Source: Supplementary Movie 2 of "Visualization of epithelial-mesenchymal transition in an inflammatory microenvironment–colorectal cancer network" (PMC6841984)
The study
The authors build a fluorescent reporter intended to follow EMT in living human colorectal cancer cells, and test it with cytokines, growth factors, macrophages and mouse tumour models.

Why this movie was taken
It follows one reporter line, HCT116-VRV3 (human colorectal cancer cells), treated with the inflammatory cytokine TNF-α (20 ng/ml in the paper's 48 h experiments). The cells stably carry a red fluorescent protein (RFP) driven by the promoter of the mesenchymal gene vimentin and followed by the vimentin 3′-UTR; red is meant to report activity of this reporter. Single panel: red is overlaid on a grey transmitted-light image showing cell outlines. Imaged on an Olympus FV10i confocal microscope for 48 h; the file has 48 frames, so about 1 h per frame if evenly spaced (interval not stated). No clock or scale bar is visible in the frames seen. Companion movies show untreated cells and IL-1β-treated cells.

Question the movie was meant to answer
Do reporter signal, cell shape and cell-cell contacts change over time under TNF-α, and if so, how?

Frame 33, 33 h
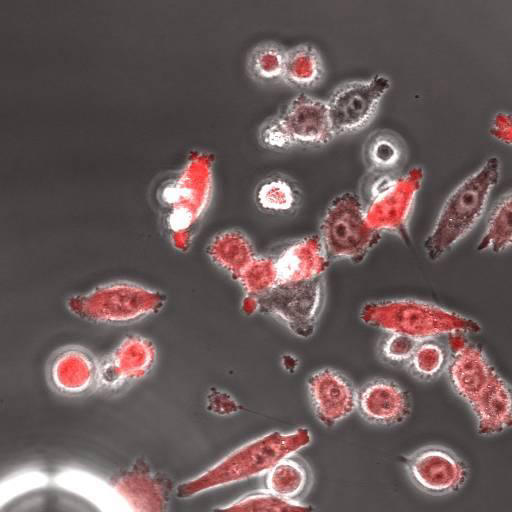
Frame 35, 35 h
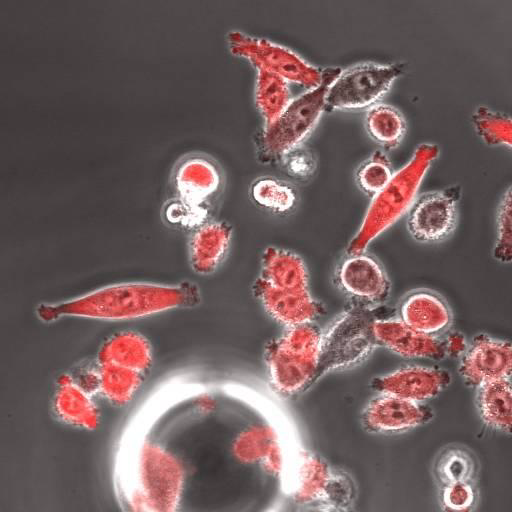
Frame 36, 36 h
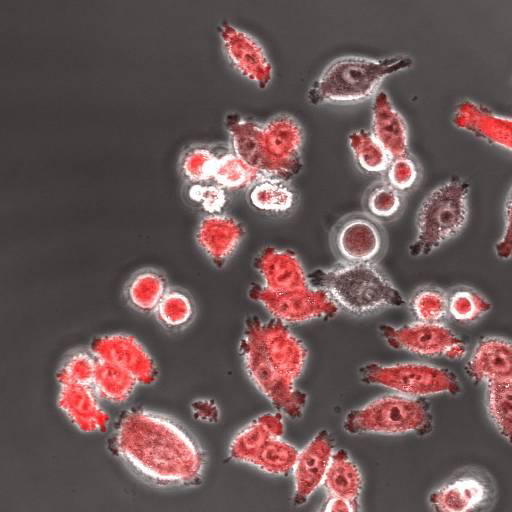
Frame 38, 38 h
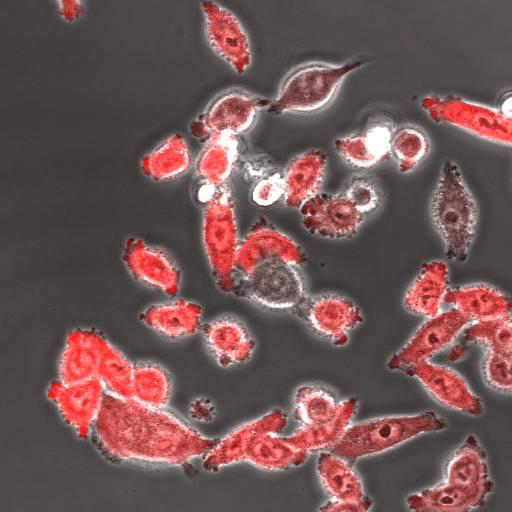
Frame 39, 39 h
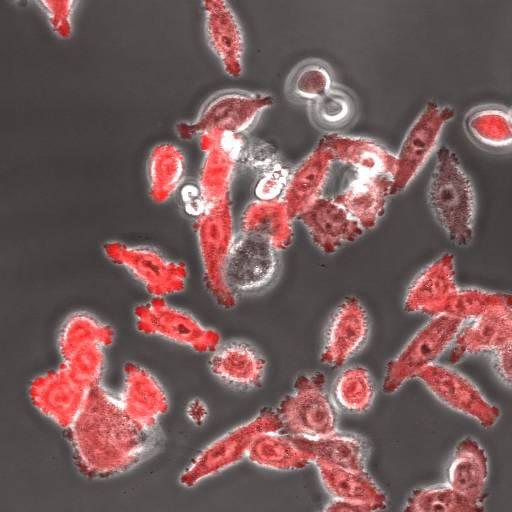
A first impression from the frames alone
Small ruffled fragments without visible nuclei arise repeatedly and persist for hours. Seen: the known fragment from the lower spindle keeps a ruffled outline for about 11 h. At least two more small, weakly RFP-positive ragged bodies appear, one at the ragged end of the broken bright chain and one on the right that remains recognisable for about five frames. Known: anucleate cytoplasts can stay adherent and ruffle for hours. Inference: two-ended spindles may shed cytoplasm routinely when contraction outpaces adhesion release, both before mitosis and during chain breakage. That would also remove some RFP from cells and leave guidance or signalling material on the substrate.

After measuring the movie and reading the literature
Stretched cancer cells leave tail scraps behind
In one film of colon cancer cells given TNF-α, four small scraps with no visible nucleus came to lie free on the dish; two clearly were snapped-off tail tips, one of them from a cell that then divided, and it kept its red protein for about 11 hours.

What cannot be tested comes first. There is no DNA stain, so 'no nucleus' means none visible; hourly frames cannot show ruffling; nothing tests membrane sealing, signalling or the cause of breakage. Roundings were not counted systematically.

Within those limits the observation is real. Under TNF-α, HCT116 cells become long two-ended spindles, and four small RFP-positive bodies come to lie free on the dish. Two of the four are seen to be former tail tips. In the clearest (A, lower left), a widened tip holds on while the shaft thins at frame 32; at frame 33 it is joined to nothing but a fine thread. Its parent rounds at frame 33 and gives two daughters by frames 37-38. The scrap persists to frame 44, shrinking from 400 to 266 pixels, its outline changing and its red signal retained. The second (B), missed by the first reader, is seen alone for only two frames; its parent probably divides too.

The third (C, right) is clearly isolated at frames 42-46 and probably older, as a red body occupies almost the same place from frame 33, although cells pass over it. It is not ruffled: its outline is nearly constant. Its RFP falls from 33.5 to 21.5 in five frames while cells do not change. The fourth (D) is tiny, lasts three frames and has an uncertain origin.

The link with division is limited to one clear and one probable event of four. Against it, at least two stretched cells rounded and gave two cells with no new scrap, one here and one under IL-1β. Shedding is therefore occasional, not routine.

One of five other movies shows a clear repeat, a single tail tip in IL-1β that is free at frame 17 and then turns bright and swells, probably dying. Untreated HCT116 shows none, but its compact colony has few tails, so no cytokine effect can be claimed. RKO was only sampled. My static-debris control failed to segment.

The source text and Figures 2 and 3 do not mention fragments; supplementary figure images were not seen. Apart from the source I opened no paper; abstracts describe severed retraction fibres in Ras-driven division, blebbisomes and shedding of nuclei-free tumour fragments. Tail breakage is the likely explanation for A and B. Reporter loss, guidance and signalling remain unsupported. This is a modest new case of a known kind.

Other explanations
1. Debris or apoptotic bodies: 5-10% for A-C. For: dying cells are common later, and the IL-1β fragment ends bright and swollen. Against: A and B come from live tail tips, are flat, phase-dark and RFP-positive.
2. Still tethered by a process too thin to see: about 10%. For: threads at 33 (A) and 40-41 (C). Against: none visible later, and A's parent has divided.
3. Small nucleated cells or pieces: below 5%. Against: no nucleolus where neighbours show them; tip origin.
4. D is debris or a neighbour's tip: about 50%.
5. Specific TNF-α effect rather than a consequence of long tails: about 20%, not testable with this control; the IL-1β case speaks against TNF-α specificity.

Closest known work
The only paper opened is the source, PMC6841984: same cells and movie, spindle change reported, fragments not. No other paper was opened (call limit reached); the following were read only as search abstracts, so novelty cannot be claimed against them. 
PMC7614879 (not opened): oncogenic Ras severs retraction fibres in division; differs in speaking of fibres, not lasting cytoplasmic bodies. 
PMC11906356 (not opened): blebbisomes, large nucleus-free motile vesicles shed by cells; same kind of body, release route not checked. 
PMC11042361 (not opened): tumour cells shed nuclei-free fragments in narrow channels; differs in flow and constriction. 
PMC10165398 (not opened): retraction fibres during rounding on detachment. 
PMC12341899 (not opened): enucleated unicellular organisms still move. 
What may be left as new is only the setting: cytokine-treated HCT116 spindle cells, with 1 clear tail loss at division.

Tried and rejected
Automatic dark-blob tracking failed and was replaced by hand-seeded masks. Static-debris control failed to segment. The IL-1β droplet at (330,262) was rejected as a fragment: RFP-free, dark, unchanging, already seen within the cell from frame 24. Top-right bodies in the IL-1β movie were ends of cells entering the field. The bright particle in untreated frame 1 is transient. 'Routine' shedding rejected: few events, and roundings without scraps exist. A rate comparison with and without cytokine was not attempted: too few events and unequal cell shape.

